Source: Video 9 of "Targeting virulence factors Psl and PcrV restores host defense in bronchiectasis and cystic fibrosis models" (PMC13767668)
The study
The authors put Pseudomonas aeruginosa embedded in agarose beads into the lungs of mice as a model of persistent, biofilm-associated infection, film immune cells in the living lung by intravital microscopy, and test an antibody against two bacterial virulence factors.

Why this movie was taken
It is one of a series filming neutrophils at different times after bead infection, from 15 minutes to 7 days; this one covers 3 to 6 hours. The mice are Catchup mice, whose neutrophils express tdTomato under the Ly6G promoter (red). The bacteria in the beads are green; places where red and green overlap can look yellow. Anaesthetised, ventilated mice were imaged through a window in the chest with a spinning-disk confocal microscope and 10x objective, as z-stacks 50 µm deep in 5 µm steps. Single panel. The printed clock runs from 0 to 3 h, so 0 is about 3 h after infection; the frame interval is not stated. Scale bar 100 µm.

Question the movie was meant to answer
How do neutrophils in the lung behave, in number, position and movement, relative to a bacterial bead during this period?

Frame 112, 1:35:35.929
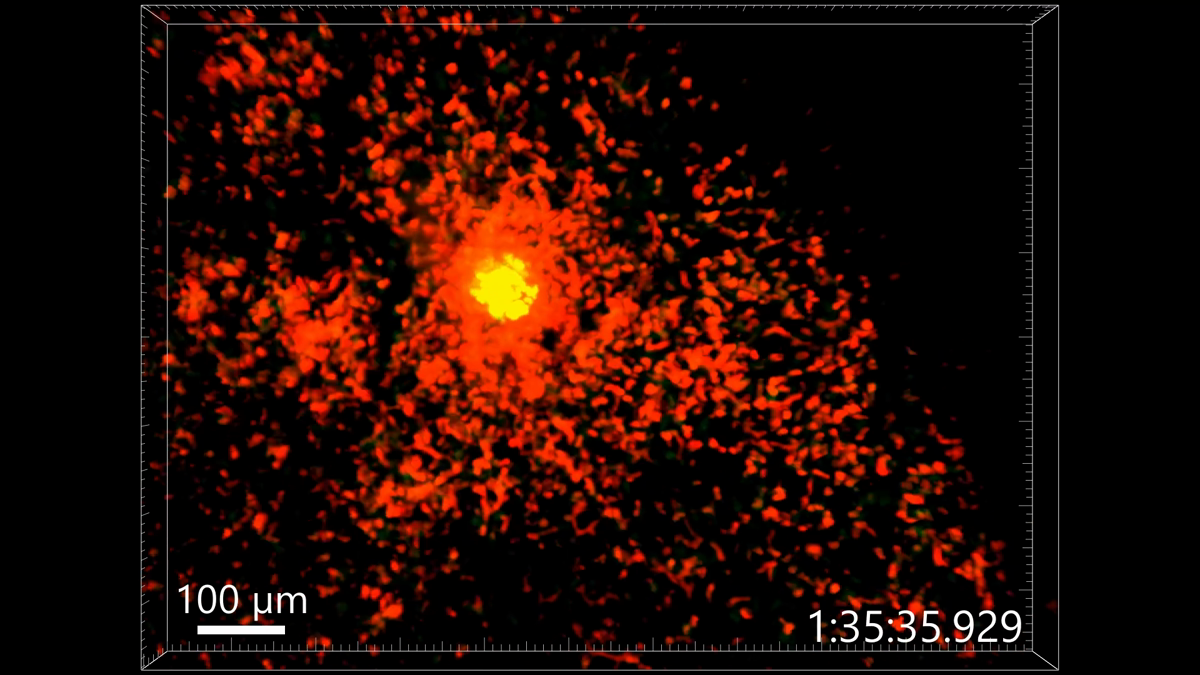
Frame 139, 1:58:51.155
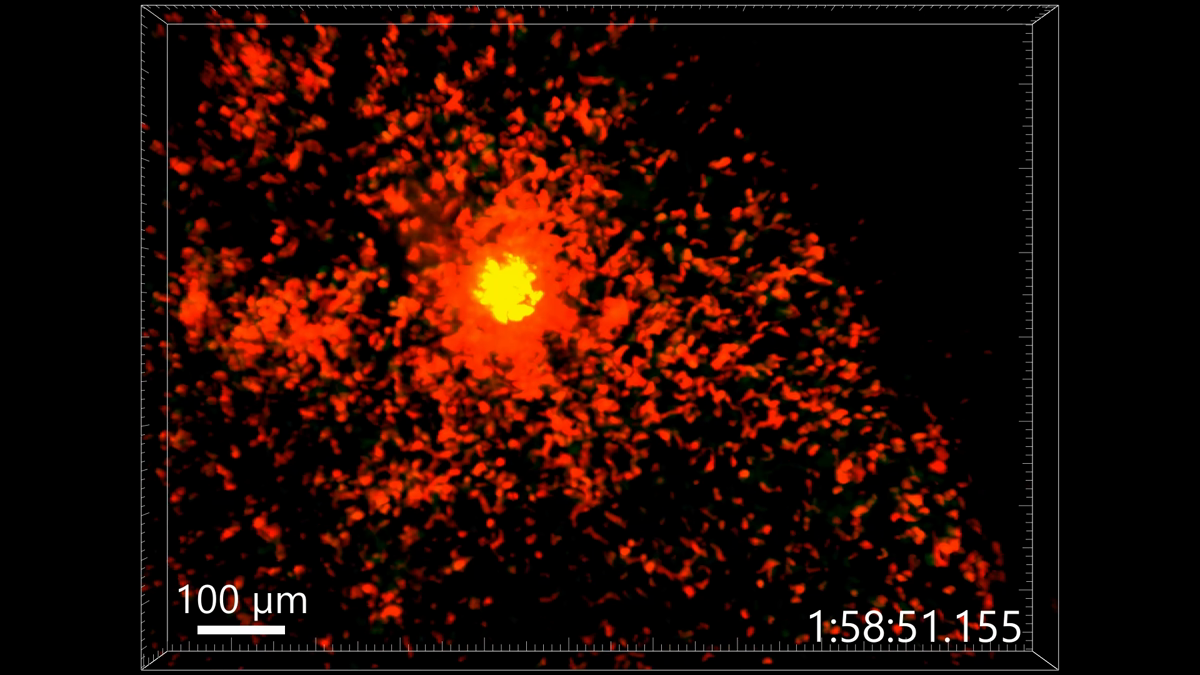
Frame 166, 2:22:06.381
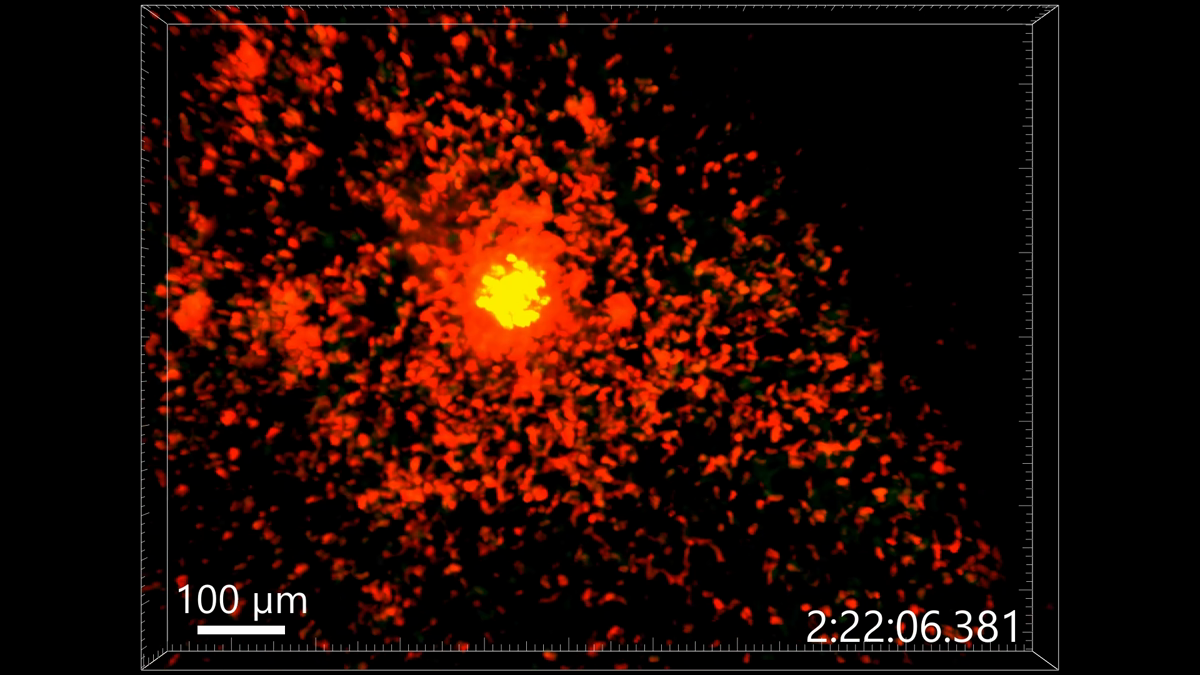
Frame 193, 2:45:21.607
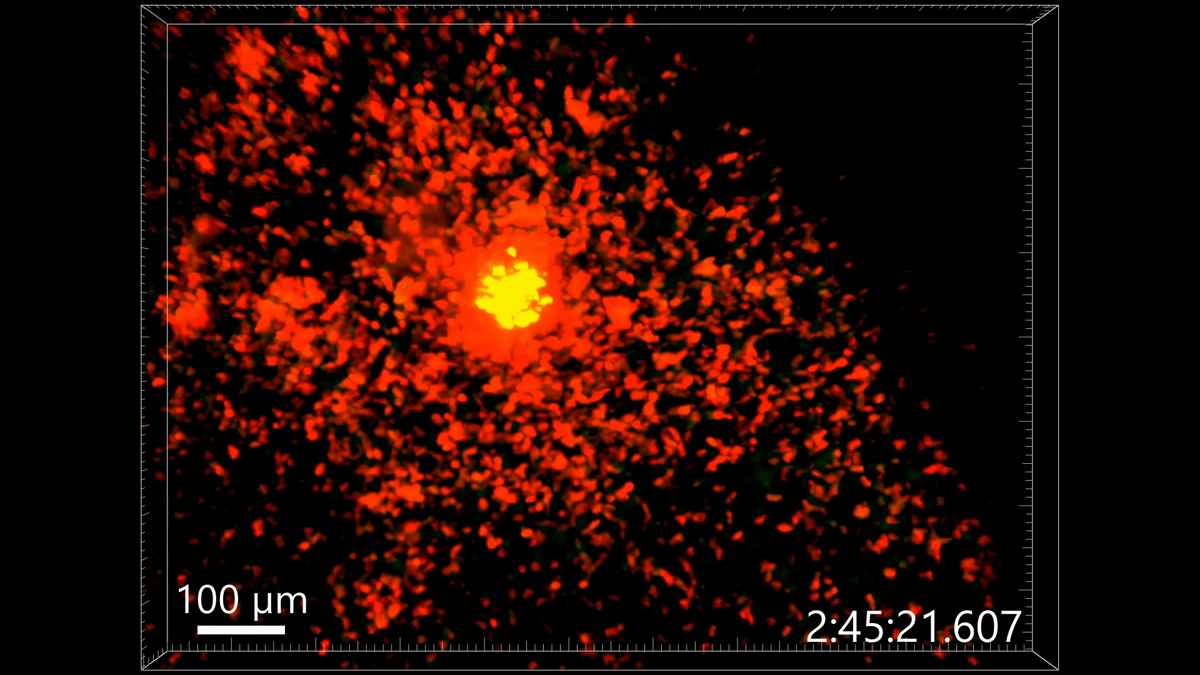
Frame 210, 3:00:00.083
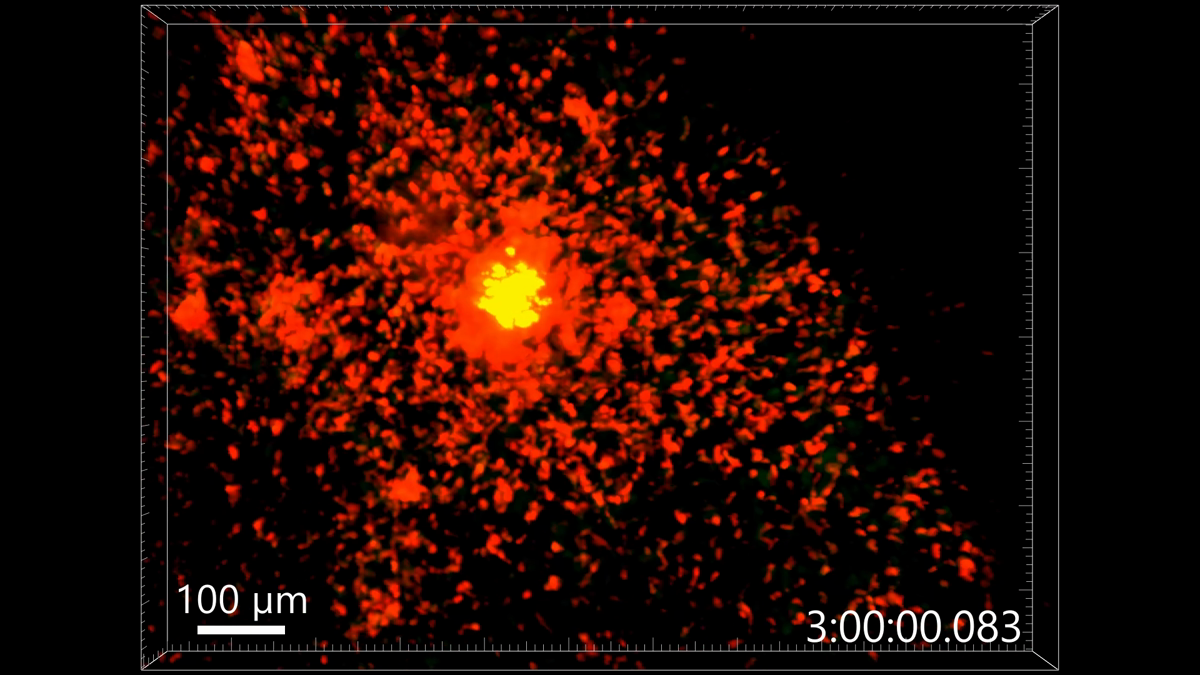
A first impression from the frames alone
Several compact satellite neutrophil clumps become distinct after the main swarm has stopped growing, and then stay in place. Seen: once the cuff has plateaued, a clump about 40 µm wide becomes distinct beside it by about 2:18 to 2:22 and keeps its position to 3:00. Other compact clumps are visible in separate places in the same late period. None contains an obvious bacteria-positive core. Known: swarms can form around small foci or dying cells, and neutrophils can plug lung capillaries. Inference: saturation of the main swarm may be followed by fixed secondary foci, either minor swarms at undetected bacteria or debris, or intravascular neutrophil aggregates. Similar timing in separate places would suggest a tissue-wide change, such as altered perfusion or a systemic signal, more than one local accident.

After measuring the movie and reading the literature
Small fixed neutrophil clusters grow alongside main swarm
In one infected mouse lung, six small neutrophil patches formed at roughly fixed spots away from the visible bacterial bead; four of the six had built up by about the time the main swarm was nearly full, and only two came later.

Besides the swarm around a bacterial bead, are there smaller swarms in the lung? What they are could not be tested: the movie has no vessel dye, dead-cell label, deeper stack or sterile-bead control. That patches exist at roughly fixed places is supported; that they arise after the main swarm stops is mostly not.

Six patches were followed: beside the cuff, at the inner margin, across the neutrophil-poor gap, top left, upper and lower. Persistent foci rise from 0 in the first hour to 8, 12, 13 and 12 in the last four half-hour windows, with 0 when frames are shifted at random. That null does not model fixed anatomy, 6 of the last 12 foci may be cuff edge, and two earlier foci faded. Only 2 of 6 (cuff-side, inner margin) stay within about 6 µm from 2:18 to 3:00; they measure about 27-38 µm.

The cuff reaches half its rise at 51 min and 90% at 81 min. Four of six patches reach half-rise by 81 min; inner margin (97) and lower (141) are later. Inner margin and top left keep rising to about 2:20, in part agreement with the reader. The cuff-side clump is in place by 1:26-1:36 and only rounds up later. The spread of onsets gives no support for one tissue-wide switch. Saturated cores hide later growth.

Green cannot settle the trigger, because the neutrophil colour itself contains green. My best reading, at about 50%, is minor extravascular swarms at unseen triggers in the same recruitment wave. Beads occur as often deep as near the surface, so a bead under the stack is an ordinary trigger. In Video 12, 11 of 14 persistent red spots stay unlabelled by intravenous anti-Ly6G, but 3 label, most are cell-sized, and it is another mouse at day 7. Video 11 has one coreless neutrophil mass, which shrinks and passes only a lower threshold. Videos 8 and 10 show none, though weakly tested. Crowded anatomy seen in projection and intravascular aggregates remain live rivals.

The passages of the paper and supplement that I read do not mention such clumps; Figures S3 and S4 were viewed, and Figure 5 could not be opened. The nearest paper, PMC12594175, shows local neutrophil foci at particle hotspots in lung; persistent swarms and intravascular lung clusters are also published. What is left as new is one field, beside a Pseudomonas bead, with no known trigger: a new case of a known kind.

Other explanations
1) Projection overlap, dense airspaces or septa and display saturation, about 25%. For: half of the last-window foci (6 of 12) may be cuff edge; instantaneous dense blobs rise from 2 to 22 as tissue red rises from 16 to 43-48; 38-71% of core pixels near ceiling; the across-gap patch shifts. Against as a full account: 0 foci in the position-jitter null, which however does not model fixed anatomy. It may well explain why the cuff-side clump looks distinct late.
2) Intravascular neutrophil aggregates in capillaries, about 20%. For: published in lung. Against: Video 12 spots mostly unlabelled (11 of 14), not decisive. Untested in Video 9.
3) Focus or tissue drift bringing existing clumps into view, about 5%. The bead's centre shifts about 27 px (30 µm) in x and its green area goes from 1,898 to about 3,400-3,700 px, so z change is possible and was not tested separately. Still crops show patches filling over tens of minutes; cells were not tracked.
4) Tissue-wide switch after the main swarm stops (the reader's inference), under 5%. Half-rises spread from 59 to 141 min; 2 of 6 sites (inner margin, lower) are after the cuff's 90% point, 4 of 6 are not.

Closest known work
Nearest: PMC12594175 (passages opened): inhaled nanoparticles make neutrophils gather at alveolar deposition hotspots around particle-laden macrophages in live mouse lung. Same: several local foci in lung within 1-2 h. Differs: sterile particles, trigger seen. Left as new: only that such foci appear beside a Pseudomonas bead swarm, in one field, without visible trigger.
PMC8298094 (passages opened): zebrafish wound swarms, transient and persistent, the latter lasting about 2 h and starting from a pioneer cell. Differs: organ, species.
PMC8648768 (passages opened): commentary on Kienle 2021; receptor desensitisation gives dynamic arrest and stable clusters. Not lung.
PMC8089477 (passages opened): growing neutrophil clusters in lung microvessels after systemic E. coli. Differs: intravascular, blood-borne.
PMC10906226 (passages opened): platelet-neutrophil aggregates grow in lung microvessels in smoke plus flu. Differs: days, platelets labelled.
PMC12077900 (abstract only): intravascular neutrophil retention lowers lung capillary flow after kidney injury.

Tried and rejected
Green signal in cores as evidence for or against bacteria: G/R equals that of ordinary neutrophils because the display colour includes green, so the test is blind to dim bacteria. Late onset of the cuff-side clump at 2:18-2:22: rejected. Synchronous onset: not supported. Thinning of the gap beside the cuff-side clump: line profiles show no clear loss of signal after 1:50. Same detector elsewhere: Video 8 none, Video 10 none outside the cuff; Video 11 none at threshold 150, and 4, 2, 1, 0, 1 at threshold 100. Positive controls: the cuffs of Video 10 (6,430 µm2 at 150) and Video 11 (9,287 µm2 at 100) are found. Video 8 has no positive control and Video 10 is dimmer with 13-frame windows, so these negatives are weak. Not run: a null with fixed anatomy, cell tracking, z drift.

